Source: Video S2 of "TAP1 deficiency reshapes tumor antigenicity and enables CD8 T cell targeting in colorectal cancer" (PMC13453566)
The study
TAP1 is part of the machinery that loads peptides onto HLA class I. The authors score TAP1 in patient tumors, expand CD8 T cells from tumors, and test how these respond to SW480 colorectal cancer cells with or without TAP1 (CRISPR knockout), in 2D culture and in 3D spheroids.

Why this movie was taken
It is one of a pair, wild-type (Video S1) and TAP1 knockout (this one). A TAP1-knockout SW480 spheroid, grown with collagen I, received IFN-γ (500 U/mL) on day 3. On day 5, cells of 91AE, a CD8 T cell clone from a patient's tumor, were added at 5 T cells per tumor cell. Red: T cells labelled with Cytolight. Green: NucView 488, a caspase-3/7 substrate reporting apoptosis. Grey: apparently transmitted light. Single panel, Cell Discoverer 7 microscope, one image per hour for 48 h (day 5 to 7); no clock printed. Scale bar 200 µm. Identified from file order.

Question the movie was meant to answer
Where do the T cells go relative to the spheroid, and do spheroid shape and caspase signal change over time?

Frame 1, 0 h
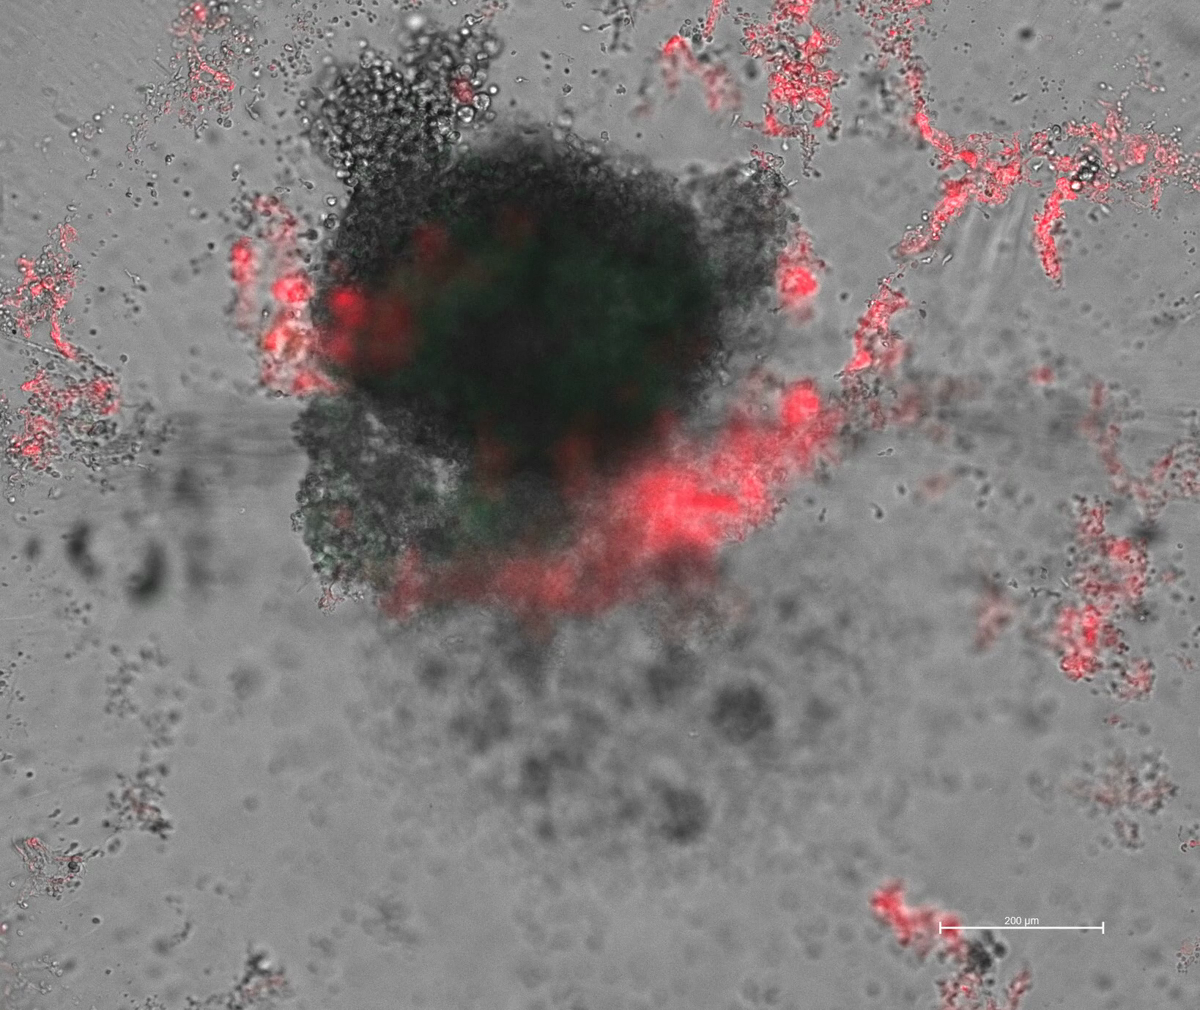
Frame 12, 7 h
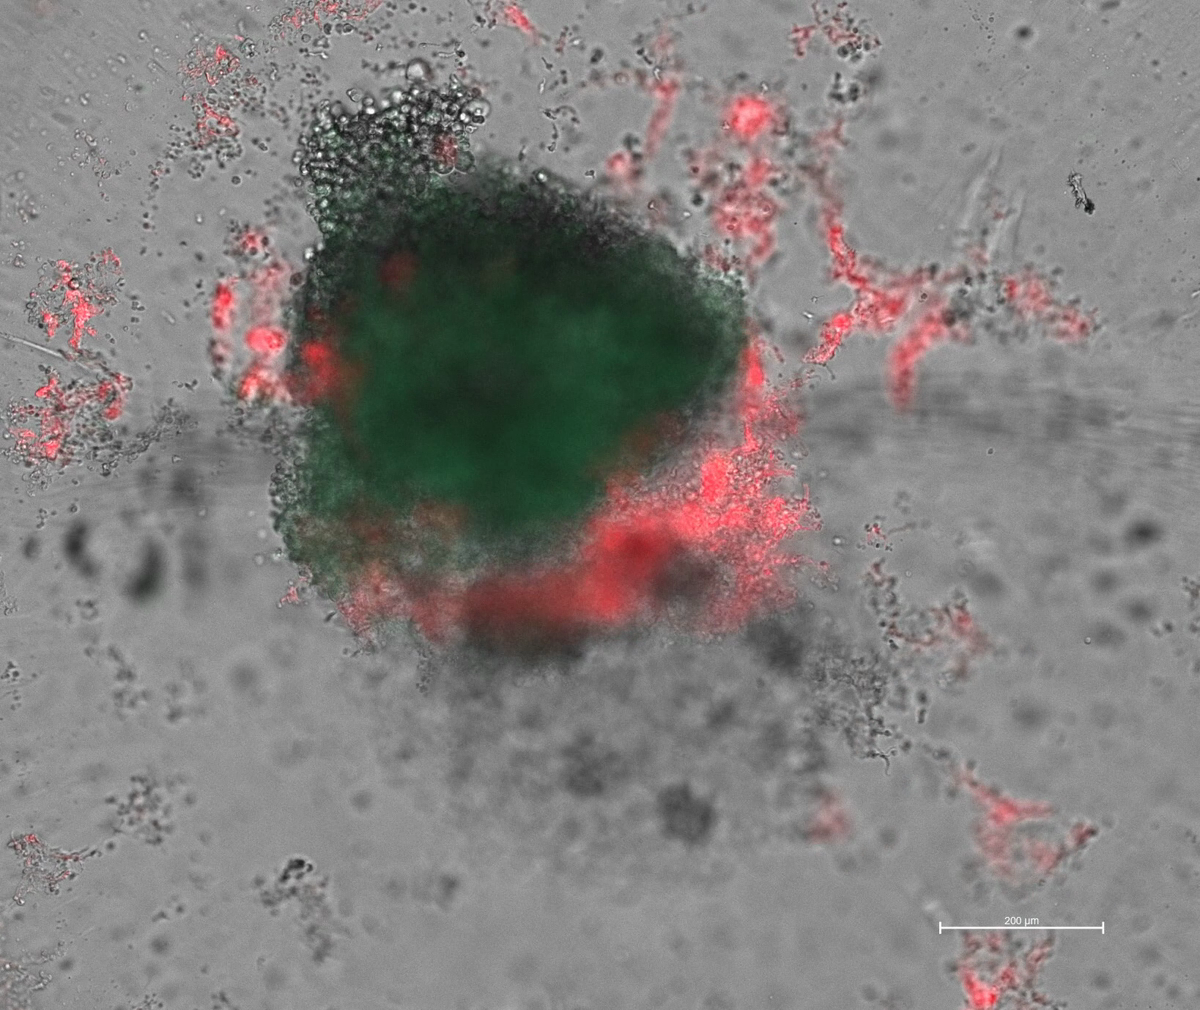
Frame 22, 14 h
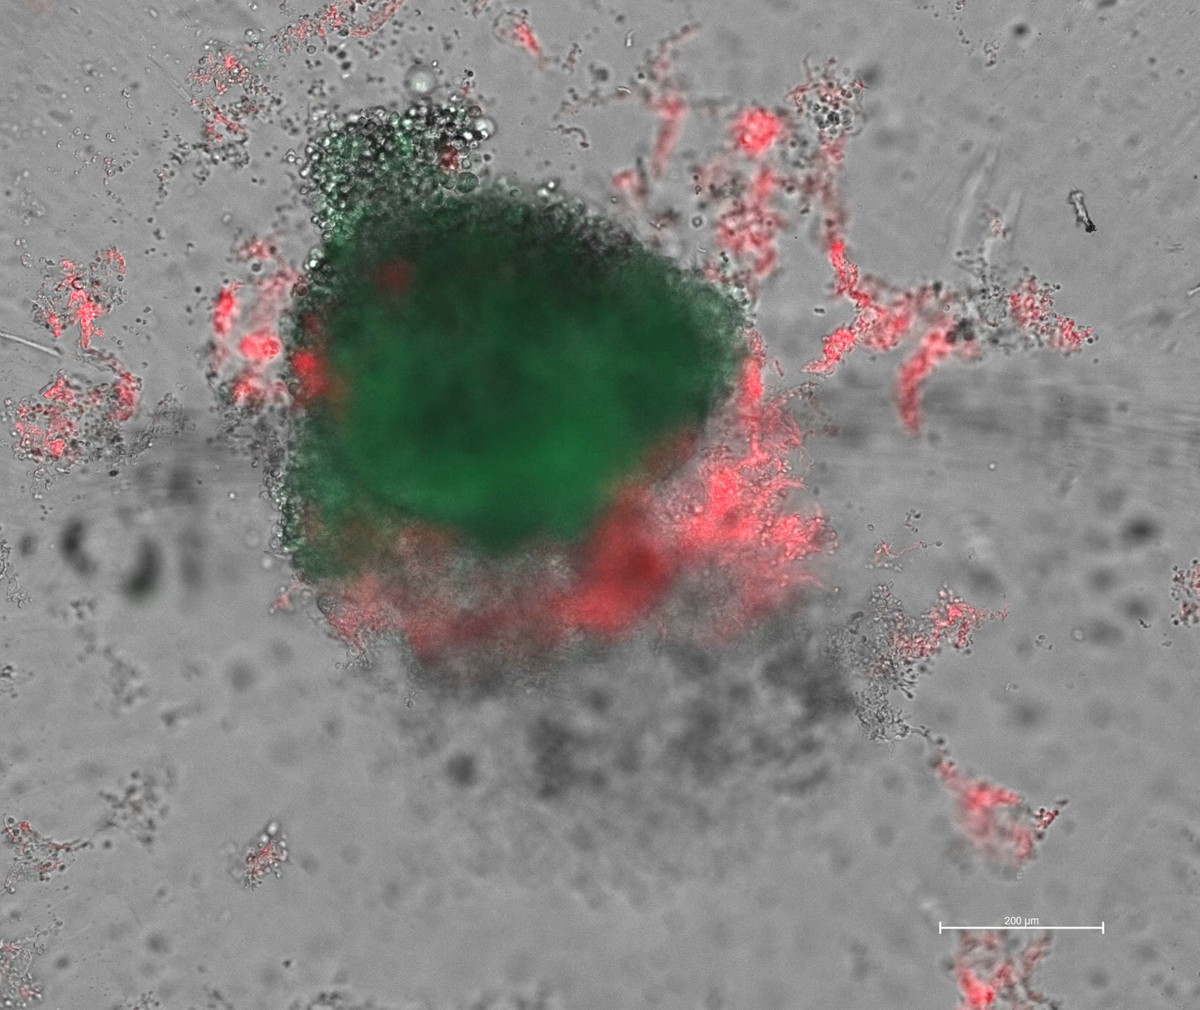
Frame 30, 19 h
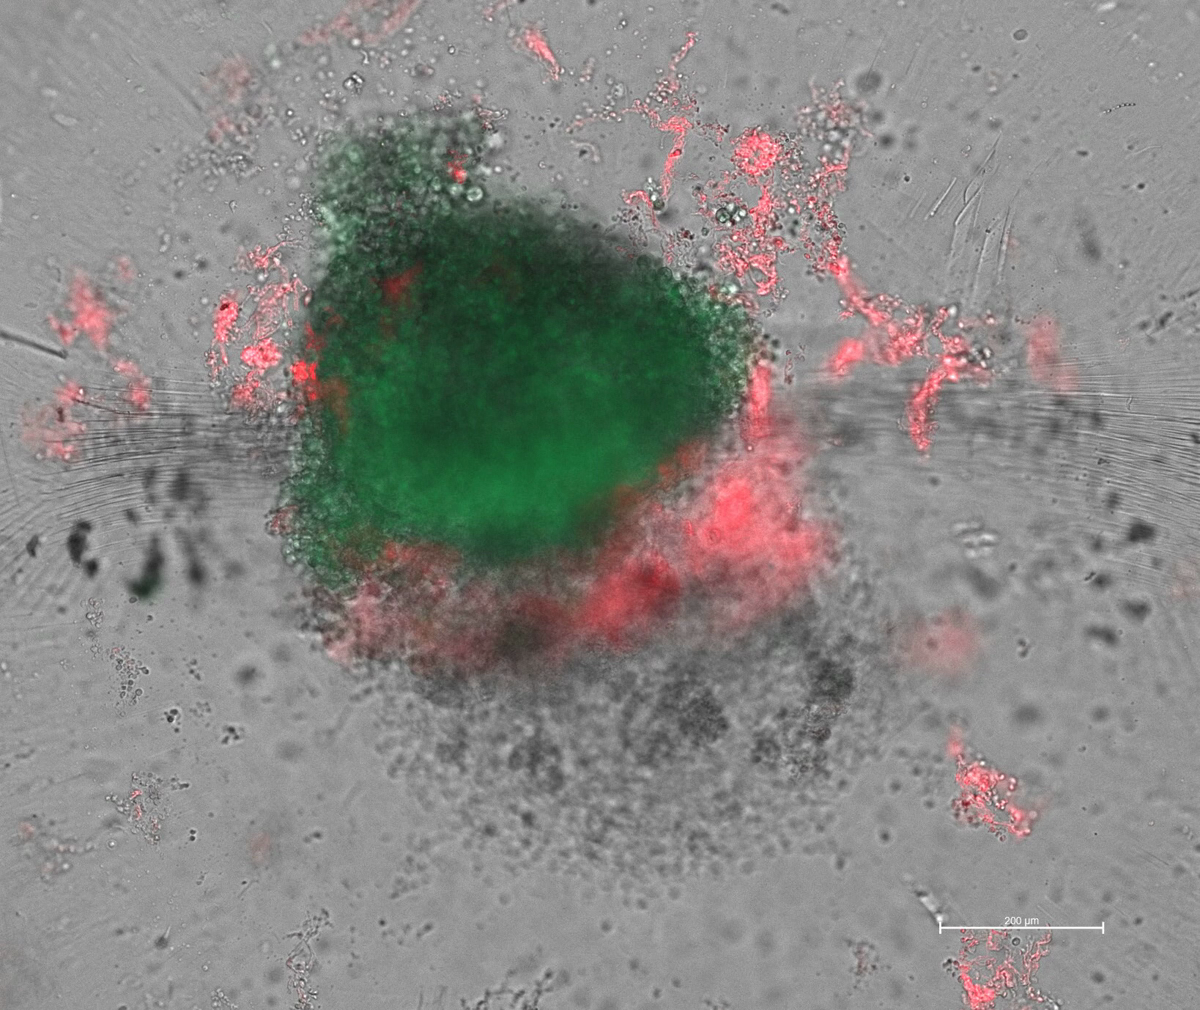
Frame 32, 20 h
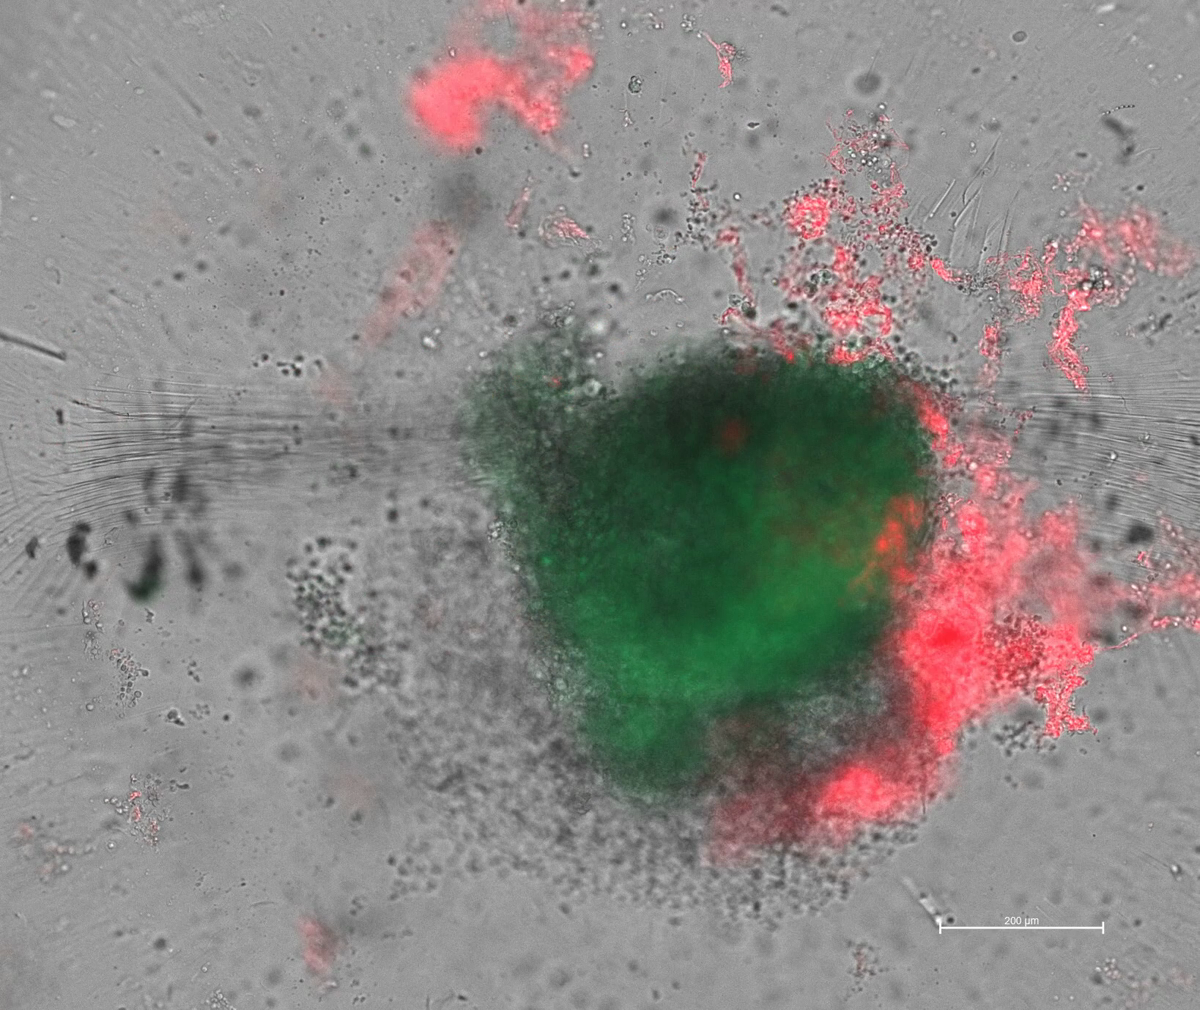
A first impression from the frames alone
The TAP1-knockout spheroid shows far more caspase-3/7 signal than its wild-type partner. Frames and notes: caspase signal fills the mass by about 7 h and climbs to 48 h. The notes record almost none in the wild-type spheroid for about 20 h and only weak scattered signal at the end. Established: losing TAP shifts HLA class I toward TAP-independent peptides without abolishing it, and such peptides can be seen by some CD8 T cells. Inference: 91AE may recognize a TAP-independent peptide, or the knockout spheroid may be more fragile after IFN-γ. Signal already present at 0 h favours a contribution from baseline fragility. One pair with unknown display settings cannot decide.

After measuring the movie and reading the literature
Known T-cell killing of TAP1-lacking tumor spheroids
One spheroid lacking TAP1 lights up far more with a cell-death dye than one normal spheroid, but this is the paper's own plotted result, and its controls without T cells point to T-cell killing rather than a fragile spheroid.

Tumor cells without the TAP1 peptide pump should be hard for CD8 T cells to see, yet the caspase reporter rises throughout this one TAP1-knockout spheroid. Against one wild-type spheroid the observation is sound: all 19 sampled frame numbers are greener in the knockout. After removing the grey image, mean core green climbs from 3.4 to 48.5 units, while wild type stays below 1 until about 33 h and ends at 2.8. The rise is gradual, survives a focus and stage jump, and the same measure detects faint late wild-type specks. Duplicated frames and a short green offset do not affect it.

The size of the contrast should not be taken from the movies. They show about 18-fold at 48 h; the authors' plot, read by eye, gives about 1.9-fold raw, or four- to fivefold above start. Display scaling or a different wild-type well probably exaggerates the pair (inference). Video S1 matched no printed wild-type 5:1 panel by eye, which may simply mean a replicate.

The movies cannot decide the cause. Neither lacks T cells, and raw data are unavailable. The paper's controls favour recognition over fragility. Six of six printed knockout wells with T cells turn green; without T cells one is dark and the IFN-γ-treated one weakly green, with its curve on the wild-type level. The clone ignores wild-type cells, responds to knockout cells, and depends largely on HLA-B*07:02, although 21% still respond without it. Knockout spheroids carry less HLA class I.

Limits remain. The knockout is one sorted line from one guide, and the clone was chosen for recognizing it; I read of no rescue, vector-matched control, HLA block in spheroids or replicate number, and the peptide is unidentified.

Signal at 0 h is weak evidence for fragility: it is about 7% of the final value, and the first frame most resembles the printed 6 h image, after a dark 3 h image. That match is visual, and the number of distinct frames does not clearly support a late start.

The finding is the central result of Figure 5, and T cells selective for TAP-deficient tumor cells were already described for LRPAP1 and preprocalcitonin peptides. A soluble contribution to killing, hinted by green not concentrated near red cells, cannot be tested in one wide-field movie.

Verdict: real in this pair, already reported; recognition supported by the paper's controls, fragility not.

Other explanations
1. Baseline fragility of the knockout after IFN-γ, about 5% as main cause. For: green at 0 h; weak green in the single printed knockout 0:1 + IFN-γ well. Against: wild type + IFN-γ 0:1 is weakly green too; the knockout 0:1 curve lies with wild type; knockout without IFN-γ is dark without T cells and green with them. A small IFN-γ-related or background signal common to both genotypes adds. Green at 0 h is about 7% of the final value; the printed 3 h panel of this well looks dark and the movie's first frame most resembles the printed 6 h panel, so movie 0 h may be hours after T-cell addition (by eye). Against that offset: 46-47 distinct hourly images nearly fill 48 h by themselves.
2. Display settings or an unmatched wild-type well: about 5% as main cause, but likely to inflate the size. If the knockout display is linear in Fig 5C MFI and shared, wild type should read about 10 at 48 h; 2.8 was measured. Video S1 matched no printed wild-type + IFN-γ 5:1 panel by eye; a replicate well would explain that, and no mislabelling is claimed.
3. Lentiviral or sorting side effect in the single knockout line raising sensitivity to any T cell, about 1%: 0% response to wild type and HLA-B7 dependence argue against it, but no rescue tests it.
4. Dying T cells supplying the green, about 1%: green fills the red-free core and is not higher near red (45.6 near, 50.4 far at 48 h). This absence of enrichment also fails to support contact killing directly.

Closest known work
Nearest: PMC13453566 (source, opened) plots the same finding with controls. Nothing is left as new in the assigned finding; what I add is only that the movie pair exaggerates the plotted difference.
PMC8783882 (opened, passages): LRPAP1-specific CD8 T cells selectively recognize TAP-deficient human cancer cells, including CRISPR TAP1 knockouts, HLA-A2; same principle; passages read are cytokine readouts on cell lines, not spheroids.
PMC6269466 (opened, passages): ppCT16-25 CTL lyse a TAP-deficient lung tumor line better than its TAP-transfected partner; HLA-A2, chromium release.
PMC4457021 (not opened, abstract start only): review of TAP-independent processing.
PMC8771540 (not opened, abstract start only): time-lapse caspase-3 in colon cancer spheroids with T cells, driven by CEA-CD3 engagers.

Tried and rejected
Green as a grey-image or brightness artefact: rejected using green minus blue with background near zero. A focus or stage jump creating the rise: rejected, gradual before and after. Green located at T-cell contacts: not found (1 movie). Duplicate frames: present, do not change the trend. Matching Video S1 to printed wild-type panels: by eye only, no convincing match, no conclusion about labelling.

